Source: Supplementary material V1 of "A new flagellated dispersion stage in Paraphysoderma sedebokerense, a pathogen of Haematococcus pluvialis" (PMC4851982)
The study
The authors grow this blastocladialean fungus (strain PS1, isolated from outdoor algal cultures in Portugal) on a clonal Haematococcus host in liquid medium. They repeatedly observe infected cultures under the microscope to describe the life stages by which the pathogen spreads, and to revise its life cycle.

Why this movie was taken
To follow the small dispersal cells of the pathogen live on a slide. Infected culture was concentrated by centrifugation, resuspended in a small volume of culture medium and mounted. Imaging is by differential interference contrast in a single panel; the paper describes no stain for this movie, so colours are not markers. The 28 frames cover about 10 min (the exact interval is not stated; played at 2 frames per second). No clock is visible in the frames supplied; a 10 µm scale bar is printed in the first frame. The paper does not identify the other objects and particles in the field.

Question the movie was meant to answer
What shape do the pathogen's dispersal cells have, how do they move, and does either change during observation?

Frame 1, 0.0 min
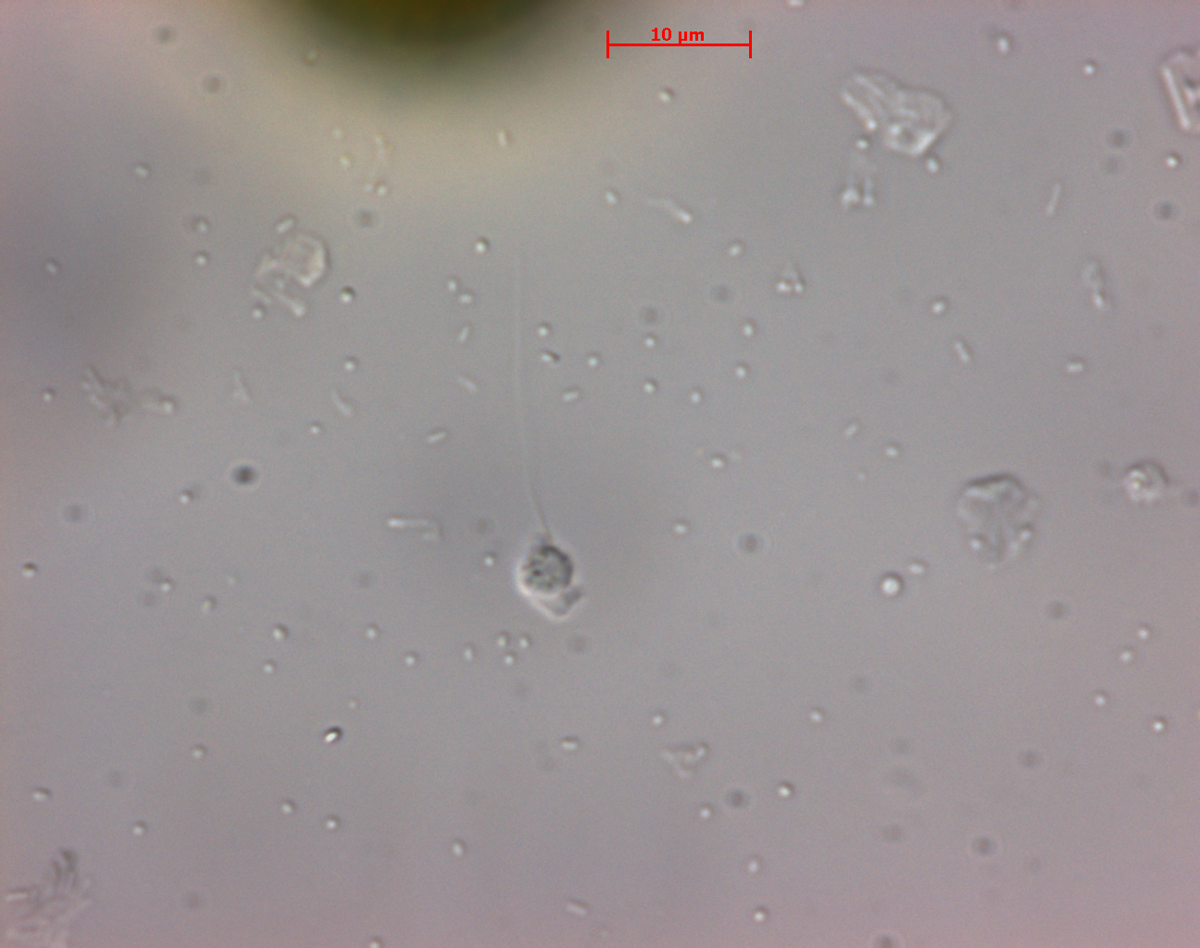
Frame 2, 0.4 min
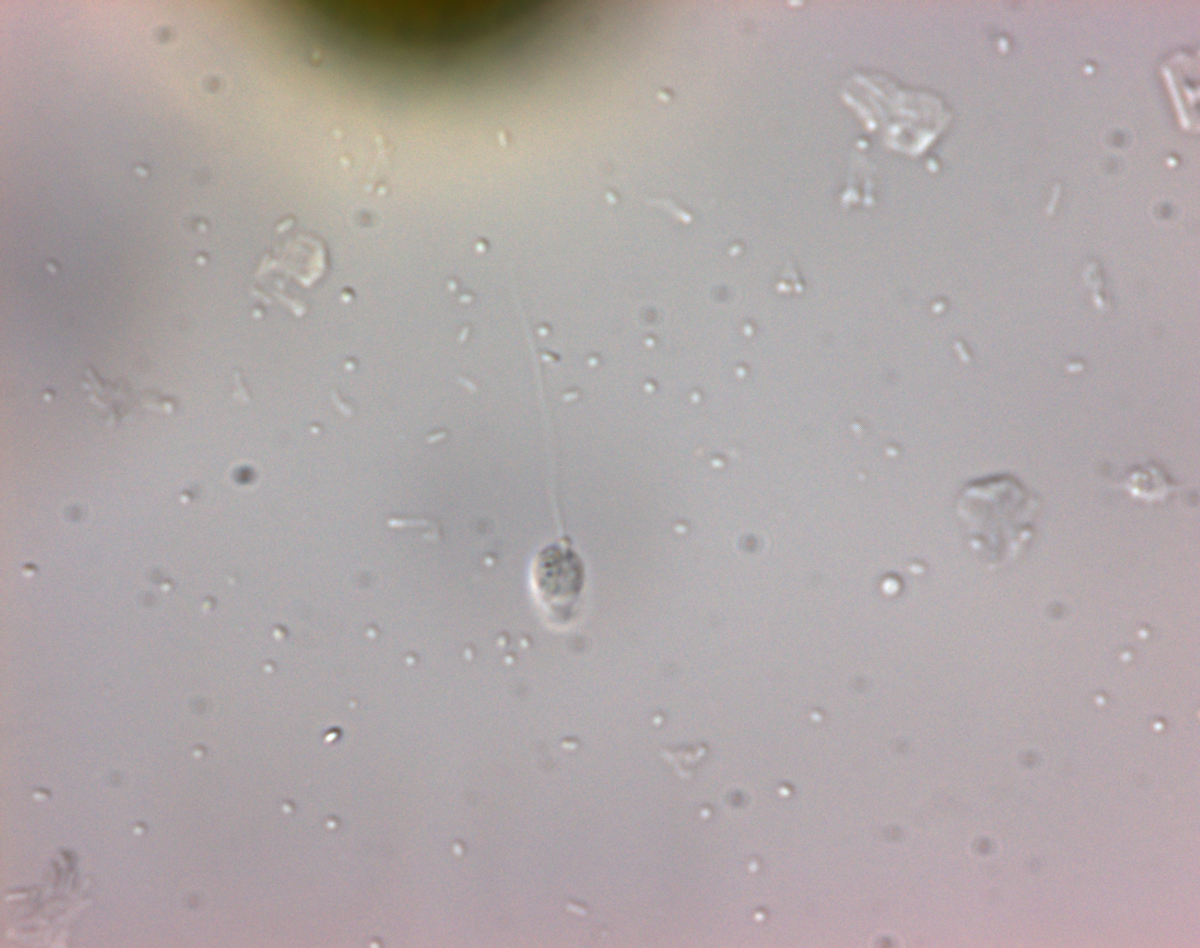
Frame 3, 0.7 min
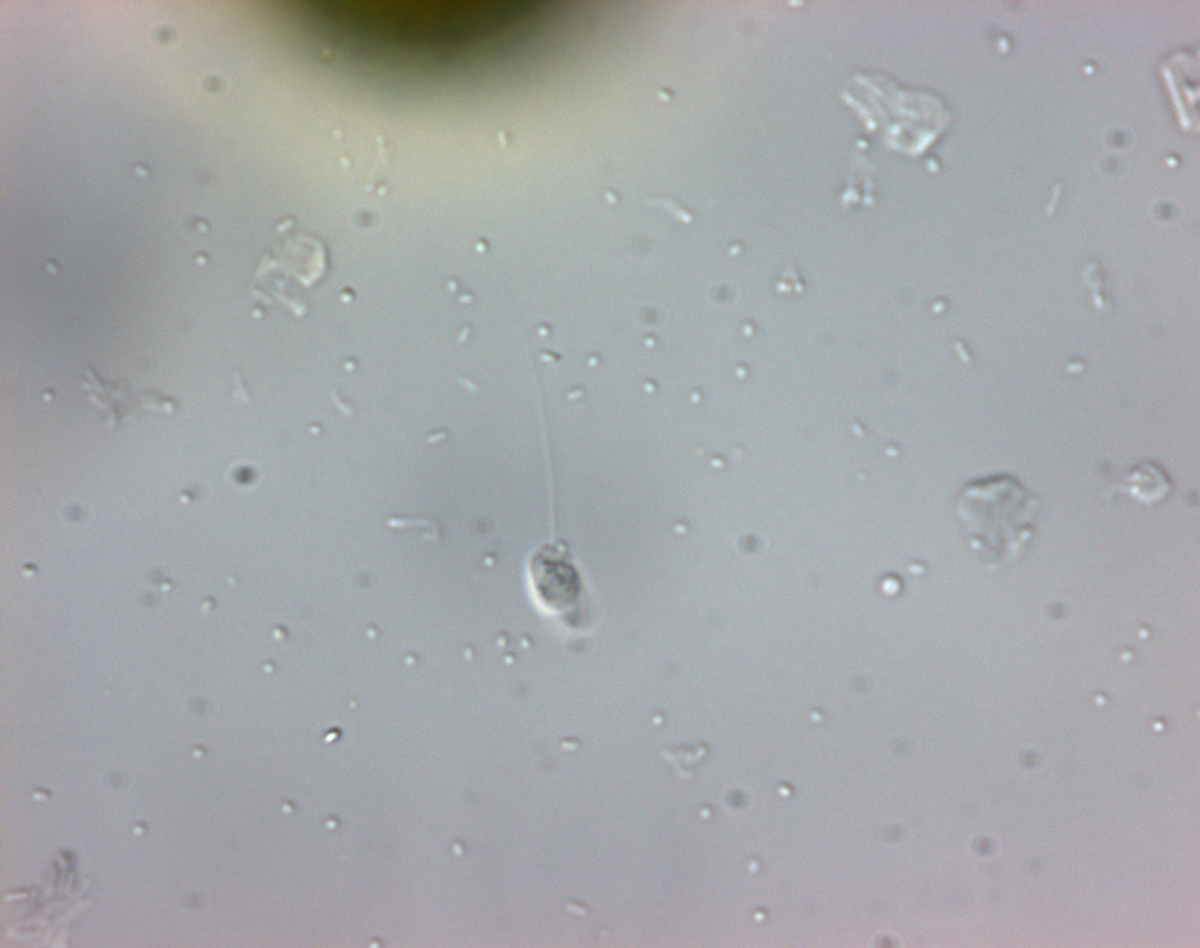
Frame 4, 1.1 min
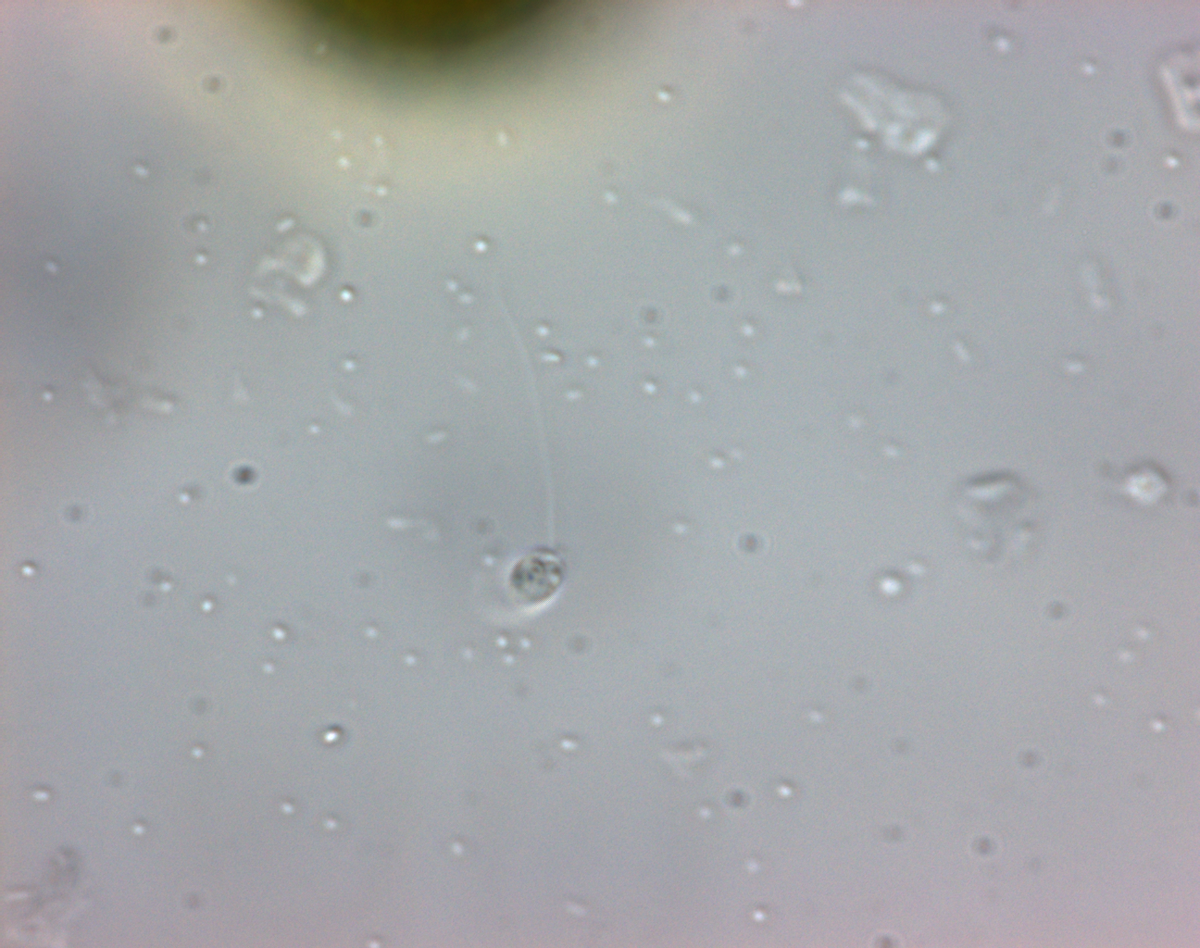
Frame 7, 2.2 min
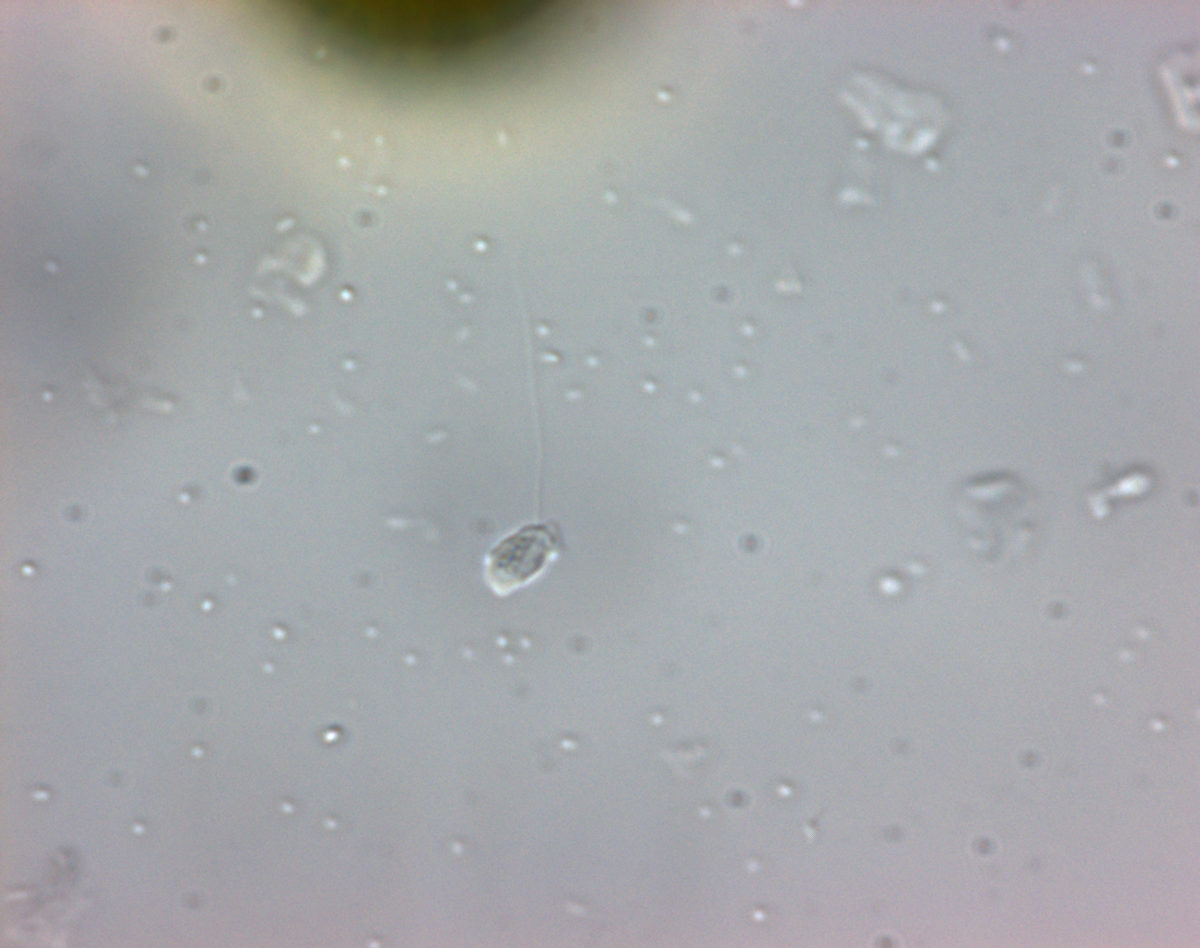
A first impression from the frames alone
The cell cycles through pseudopods for the whole movie while keeping a long, almost quiescent flagellum. Seen: lobes, sheets and tufts form and disappear repeatedly while a flagellum of about 17-20 µm stays attached. It is usually sharp enough to trace and shows no propulsive waves. The body ends only 1-1.5 µm from its start. Known: blastocladialean zoospores usually swim, and crawling is often linked to settling and flagellar loss. Inference: amoeboid activity and flagellar retention are uncoupled here, and axonemal beating may be held off while the cortex is active. This could be a lasting intermediate, a reversible state in which the cell could swim again, or a cell stressed by mounting. The movie does not show what preceded or followed it.

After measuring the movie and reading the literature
Crawling fungal spore mostly holds its tail still
One dispersal cell of an alga-killing fungus changes shape like an amoeba for ten minutes while still carrying its swimming tail, which looks still in most snapshots but swings to a new direction at least twice; the paper reports the shape change with the tail kept, but says the tail keeps its typical movement.

What cannot be settled comes first. One cell was followed, frames are about 22 s apart, and neither its earlier swimming nor its later fate is shown. Beat frequency, cause of rest and reversibility are untested.

The cell stays within about 3 µm while changing shape. Lobes, tufts and sheets are clear in 18 of 28 frames. The flagellum is traceable in 26 of 28. The reader's core description is right, with two corrections. The centroid moves more than stated (net 2.0, maximum 2.9 µm). And the flagellum is not simply quiescent: it turns by roughly 60° between frames 7 and 9 and by about 130° between 17 and 19, and its shaft cannot be seen in the frames between, 8 and 18. With bases aligned, 12 of 20 adjacent pairs differ by under 0.7 µm, but 8 differ by 0.8-3.3 µm.

The movie holds an unexpected clock. In frames 6 and 18 a passing swimmer appears four times at steps of about 10-11 µm, so these pictures seem to sum about four sub-exposures. In frame 6 the flagellum is nevertheless one line, no wider than in frames 4-5. Simulating four-position swings of that line halves its peak at ±2° and nearly erases it at ±4°. The shaft therefore moved sideways by less than about 0.3 µm while the swimmer covered about 33 µm. In frame 18 no shaft is visible, through motion or tilt, so this direct test supports rest in one of two cases. In frames 13-16 the curve repeats to within 0.14-0.48 µm. Continuous beating is unlikely; intermittent movement is likely.

The source paper already reports the main event. It uses this movie and Fig. 2c-f for the zoospore-to-amoeba transition, pseudopods at one end and flagellum at the other. It adds that flagella kept their typical movement, which the sharp frames do not support, though brief swings are compatible. Fig. 1 draws the intermediate; Fig. 3 shows amoebae without visible flagella. A later paper on the species describes amoeboid intermediates with a long 'pseudocilium'. Batrachochytrium makes pseudopods with a flagellum attached, Spizellomyces crawls before retracting its cilium, and sanchytrids crawl with an immobile one.

The best account is an ordinary settling zoospore with its flagellum mostly at rest. Suppression of beating by the active cortex is untested, and mounting, light or centrifugation could have stopped it. V2 and V3 show no flagellated cell, so repetition is not testable. What remains beyond print is modest: in one cell, a mostly resting flagellum with brief swings, at odds with one phrase of the paper.

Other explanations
1. Continuous beating missed by slow sampling. For: about 22 s interval, authors' wording. Against: frame 6 would smear or split with swings of ±2-4°; repeated curve in 13-16. About 5%.
2. Stillness caused by stress, light, compression or centrifugation (15,700 g, 5 min). For: concentrated mount, illuminated; the authors suspect light changes another amoeba type. Against it being general damage: protrusions stay vigorous, another amoeba crawls and swimmers pass in the same field. Not excluded as the cause, about 25%; dying cell about 3%.
3. Flagellum stuck to glass. For: smooth fixed arcs. Against: it changes direction in 7-9, 17-19 and 25-28. About 10%, as intermittent sticking.
4. Permanently immotile 'pseudocilium'. For: that word is used for this species in PMC6446968. Against: fast flagellated swimmers occur in the same preparations; a pause is not permanent loss. About 10%.
5. Reversible state that swims again. For: source says zoospores swim off from host surfaces. Against: no resumption here. Cannot tell.
6. Cortex holds off the axoneme (first reader's mechanism). Untested; pseudopods are also present in frames 8 and 18, around the turns, so no exclusive relation is visible.
(Rivals 2-4 overlap with the best explanation; they concern why the flagellum rests.)

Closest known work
Nearest: PMC4851982 (opened, source): same movie, same coexistence; differs in saying flagella kept typical movement.
Nearest outside it: PMC6446968 (opened passages): same species; Fig. 1A,B legend describes intermediate amoeboid swarmers with two or three pseudopodia and one long 'pseudocilium', beside fast flagellated zoospores. Same form; the passages read give no time course of flagellar movement.
PMC8371127 (opened passages): sanchytrid amoeboid zoospores with an immobile pseudocilium dragged behind; there immobility is constitutive and swimming never seen.
PMC5461030 (opened passages): Batrachochytrium zoospores make dynamic pseudopods with or without a flagellum; different phylum.
PMC7725310 (opened passages): Batrachochytrium cells have a flagellum but mainly move with protrusions.
PMC7213984 (opened passages): swimming Spizellomyces zoospores can also crawl, before the 20-24 µm cilium retracts.
PMC12659703 (opened passages): cilium retraction and axoneme degradation over about 2 h.
PMC7912770 (opened passages): notes both propagule types only.
Left as new: in one cell, the retained flagellum mostly rests and is re-aimed briefly.

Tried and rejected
Progressive flagellar shortening: visible length falls from about 19 to 14-16 µm, but endpoints are manual, the tip fades with focus and tilt changes; rejected as a finding.
Frames 8 and 18 as proof of beating: the shaft is missing, but tilt out of plane explains it equally well.
Apparent second flagellum in difference images of frames 8, 12 and 17, and secondary lines in 13-16: imprints of the reference frames.
Shape-only similarity: adjacent pairs are mostly closer (0.13-0.69 µm in 17 of 20) than the non-adjacent median (1.07), but most shapes are simple arcs, so this alone is weak evidence.
Automatic detection of transient objects: frames 1-3 gave false hits from brightness changes and debris; only the four-fold images in 6 and 18 were kept.
Flagella on cells in V2 or V3: none visible, but V3 resolution is too low to exclude thin ones.

